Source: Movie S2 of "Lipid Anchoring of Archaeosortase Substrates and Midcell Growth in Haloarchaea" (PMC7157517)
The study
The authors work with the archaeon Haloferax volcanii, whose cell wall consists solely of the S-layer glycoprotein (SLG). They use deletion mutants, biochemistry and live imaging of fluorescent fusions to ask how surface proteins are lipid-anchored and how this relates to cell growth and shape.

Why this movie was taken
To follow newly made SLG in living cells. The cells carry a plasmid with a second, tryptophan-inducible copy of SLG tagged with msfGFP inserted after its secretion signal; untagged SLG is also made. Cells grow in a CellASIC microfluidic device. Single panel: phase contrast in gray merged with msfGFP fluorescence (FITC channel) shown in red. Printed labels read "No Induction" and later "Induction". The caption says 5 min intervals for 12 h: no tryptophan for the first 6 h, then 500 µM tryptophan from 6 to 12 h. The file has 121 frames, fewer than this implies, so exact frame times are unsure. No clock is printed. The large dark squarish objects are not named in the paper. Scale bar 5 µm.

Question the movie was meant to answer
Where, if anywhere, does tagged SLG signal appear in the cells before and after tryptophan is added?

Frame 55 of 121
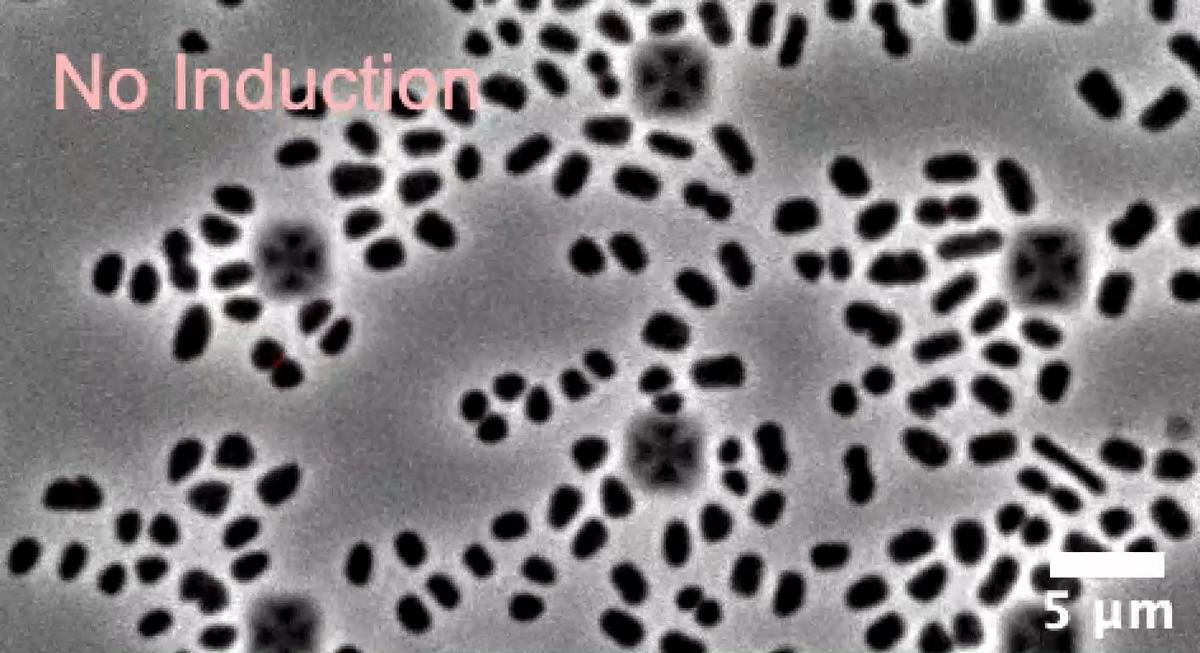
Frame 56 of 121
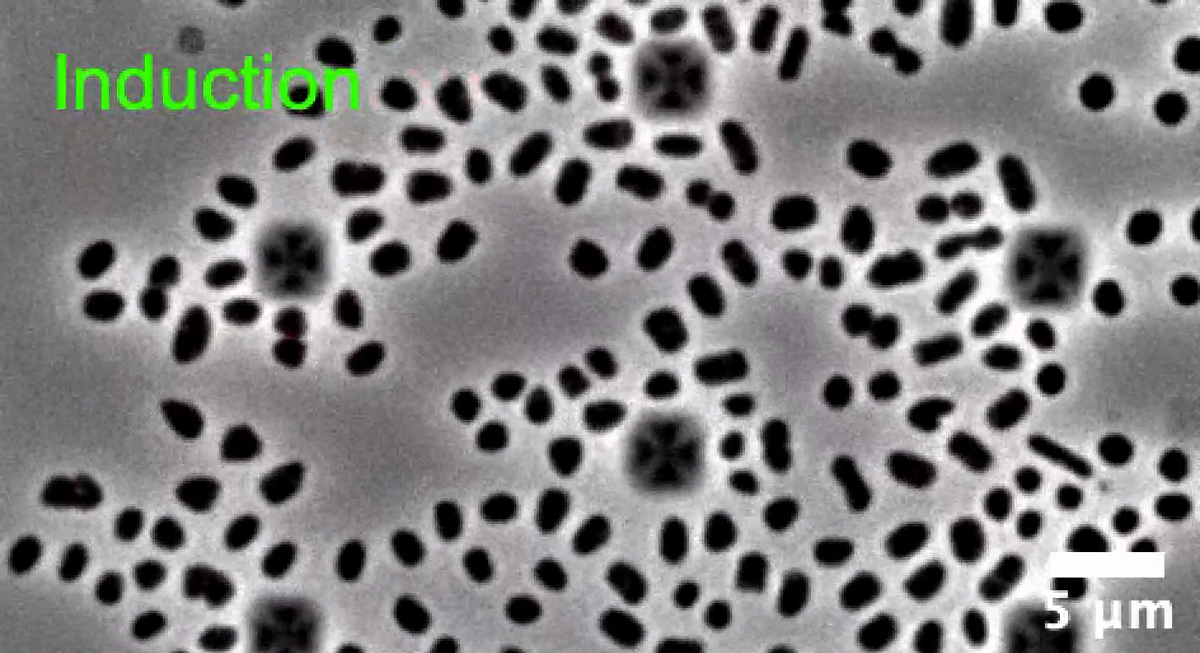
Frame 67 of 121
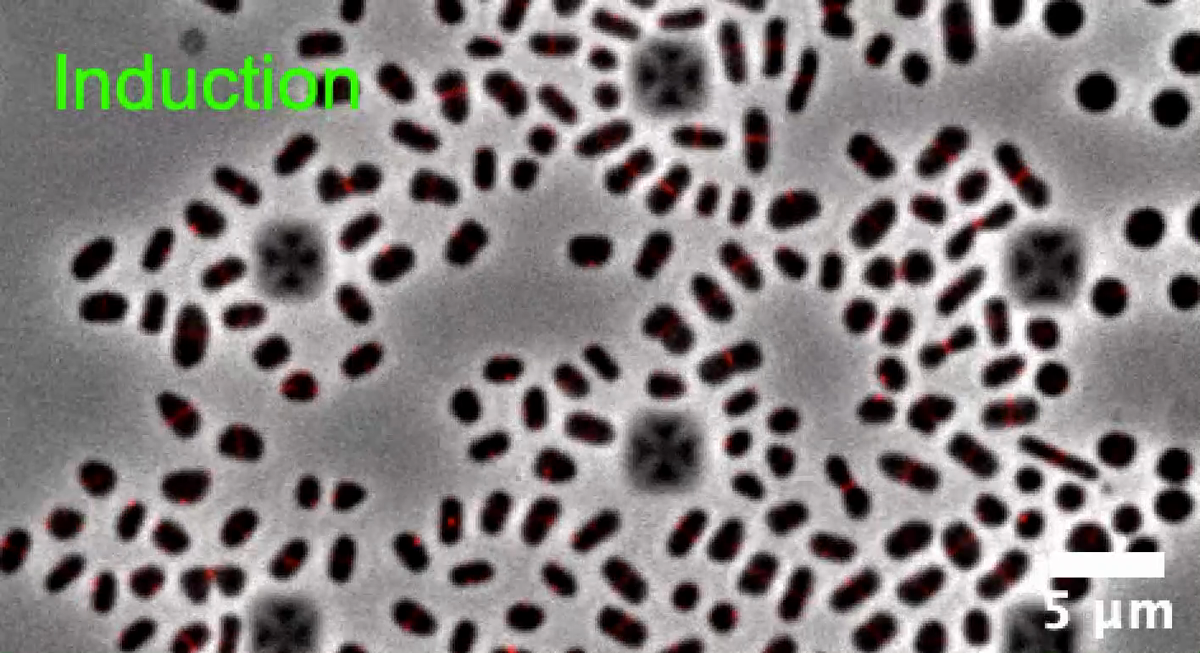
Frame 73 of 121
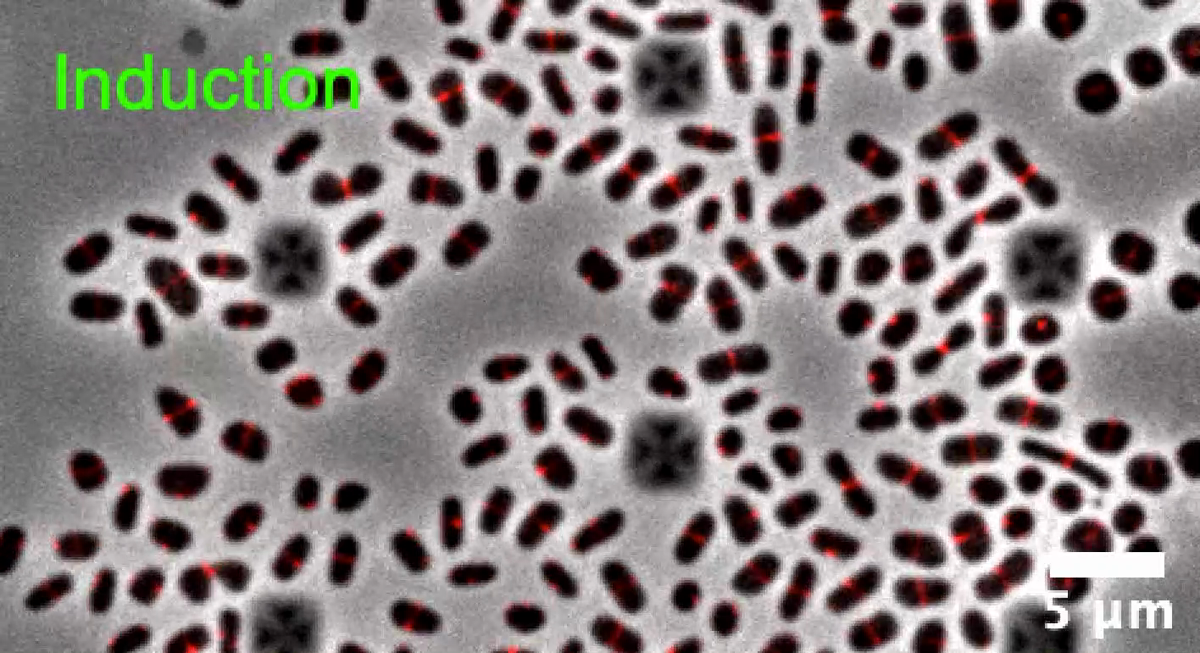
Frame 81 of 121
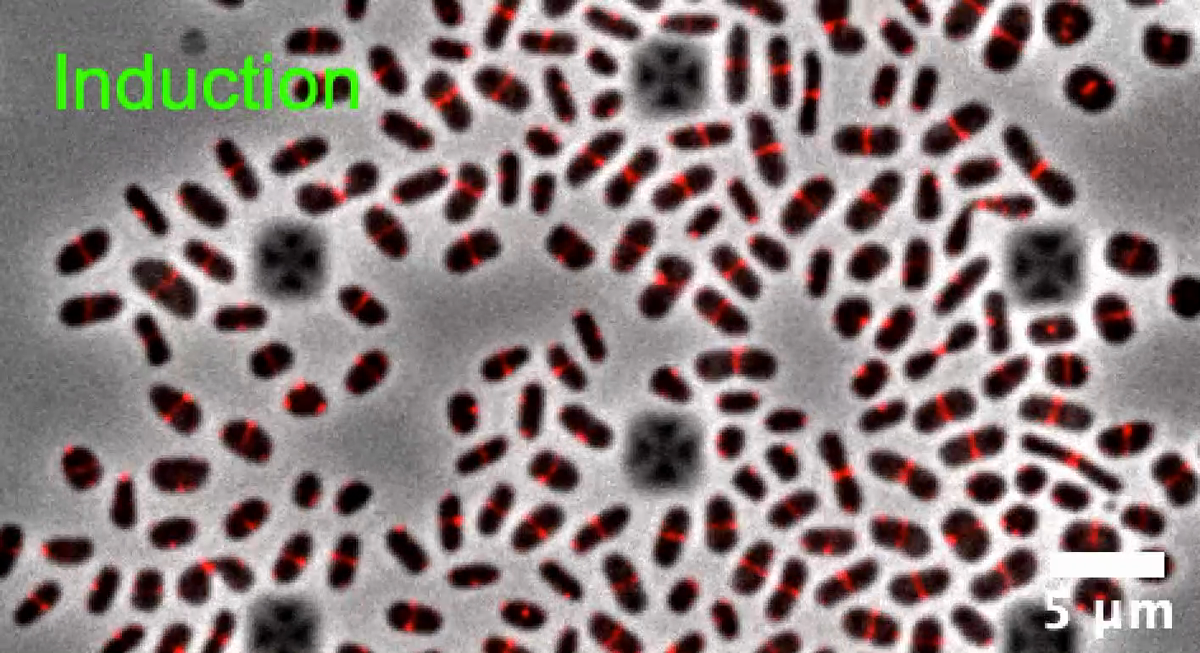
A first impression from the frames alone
A deep one-sided division notch appears to open back up, and the cell later grows as one rod with a midcell band. Seen: this cell has a notch at frame 55 and is deeply C-shaped at frame 56. In the same position it shows only a shallow dent by frame 59 and an undivided irregular ovoid at frames 62-67. From about frame 73 it is a single lengthening rod with a strong SLG band, and it stays undivided to the end. Before induction, comparable notches closed within one to three frames. Inference: the furrow regressed around the medium switch, so one-sided constriction can be reversible until the lattice closes, and the cell later rebuilt a growth zone. The earlier notes treated such notches as leading to division and did not follow this cell.

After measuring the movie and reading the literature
One archaeal cell's division notch seemed to vanish
Around a change of medium, 1 of about 25 notched Haloferax cells lost its visible division notch between two successive frames, showed a shallow dent again on the same face seven to eight frames later, and then grew as one long cell, but a flat movie cannot tell a furrow that reopened from a cell that rolled over.

What cannot be settled comes first. This is one cell in a flat phase movie without a z-stack, membrane dye, FtsZ label or mock switch. Whether its furrow reopened or the cell rolled cannot be tested, nor can the cause.

What is seen is clear. A Haloferax cell had a two-sided waist at midlength in frames 54-55. When the label changes to Induction at frame 56, the same cell, picked out by matching 15 local cells (cost 22.9 against 60.5 for the next choice), is C-shaped with one notch. Between frames 57 and 58 the depth falls from 4.0 to 0.5 px at all five thresholds, while the cell hardly moves and loses no lobe. It later lengthens nearly threefold with one SLG band and stays undivided.

Three details narrow the first reading. One-sidedness appears only across the switch. The notch is about 0.19 um, 15% of cell width. And a dent returns on the same face at frames 65-69, where the first band forms.

Among about 25 cells notched at the switch, inspected by eye, this is the only one that lost its notch; three other mainly one-sided notches deepened and split. Before the switch, 85 of 102 automated tracks divided and the single flagged regression was a cell cut by the scale bar; 16 tracks were unresolved or lost. No convincing case was found in three fields of Movie S1. So the claim that the switch makes furrows reversible is not supported beyond this cell.

Two readings remain nearly equal: relaxation with later reuse of the site (about 40%), or rolling that hid a lasting furrow (about 37%). For rolling are the changed view, the switch moving cells by a median 4.3 px, and the same-face return. Against it is the near-still position at 57-58. A passing deformation (about 18%) fits the 10% area loss across the switch while matched cells gained a median 6.6%.

Non-division is not special to this cell: object count stays at 148-149 from frame 64 to 85 while total area rises. This fits the growth and shape defects that the paper reports, but tryptophan, tagged SLG and flow are confounded.

The paper does not report the event in the passages and figures opened. The nearest opened result, SepF depletion, shows rings that fail to constrict while cells grow, not a visible furrow reopening. The key FtsZ1/FtsZ2 paper could not be read. Repeating mock and inducing switches with z-stacks, membrane dye and tagged FtsZ would decide.

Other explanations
1. The cell rolled or tilted: a persistent furrow faced the objective at 58-64 and came back into profile at 65-69. About 37%. For: view changed across the switch; cells were moved; same-face return; every other notched cell kept its furrow or divided. Against: centroid and axis nearly still at 57-58. Phase interior is clipped to black, so a hidden furrow can be neither seen nor excluded.
2. The C shape at 56-57 was a passing deformation or out-of-plane lobe caused by flow or medium change, separate from the frame-55 furrow. About 18%. For: area fell 10% when neighbours rose (lowest 8% of 104); bite is off-centre. Against: same depth as the furrow one frame earlier.
3. Wrong cell, lost daughter, or segmentation/encoding artefact. About 5%. Against: assignment cost 22.9 versus 60.5, net area gain, five thresholds agree.
Separate question, why it never divides: induced SLG-msfGFP, tryptophan or flow may slow division broadly. One waist at (849,487) stayed 3-7 px deep while lengthening to the end; a C-shaped cell at (207,590) took until frames 94-98 to split. No mock switch separates these causes.

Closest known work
Nearest opened: PMC8187382 (by passages): H. volcanii SepF depletion blocks constriction of FtsZ1/FtsZ2 rings and cells enlarge without dividing. Same: failed division with continued growth. Differs: genetic depletion; no visible furrow described reopening in the passages returned. What is left as new is only a single ambiguous case of a visible notch disappearing and its face later carrying a growth band.
PMC7439475 (by passages): Halobacterium delta-ftsZ2 rings that do not constrict, cells elongate. Differs: failure before a visible furrow.
PMC7157517 (source, by passages): general growth/shape defect, no furrow regression.
PMC7617734 (by passages): compressed H. volcanii stop dividing and cellularise. Differs: compression.
PMC8418109 (abstract; passages uninformative): hyperosmotic shock transiently accelerates E. coli constriction; opposite direction.
PMC7349700 (abstract only): unilateral furrows in Dictyostelium.
PMC7611241 (Liao et al. 2021, H. volcanii FtsZ1/FtsZ2) could not be opened and is the main unread source.

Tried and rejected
Focus or display change (rejected for 57-58; frame 53 is a brighter, lower-contrast frame and was not relied on). Repeated frames (none). Lost lobe (rejected). Wrong cell (rejected). A general effect of the switch on notches (not supported: 1 of about 25). More regressing cells: large depth drops elsewhere that were viewed were a chamber support and red SLG signal entering the mask; flagged (392,264) is red-signal flicker. Phase interior as a rolling test failed because cells are clipped to black. Time gap at 55-56 could not be estimated.

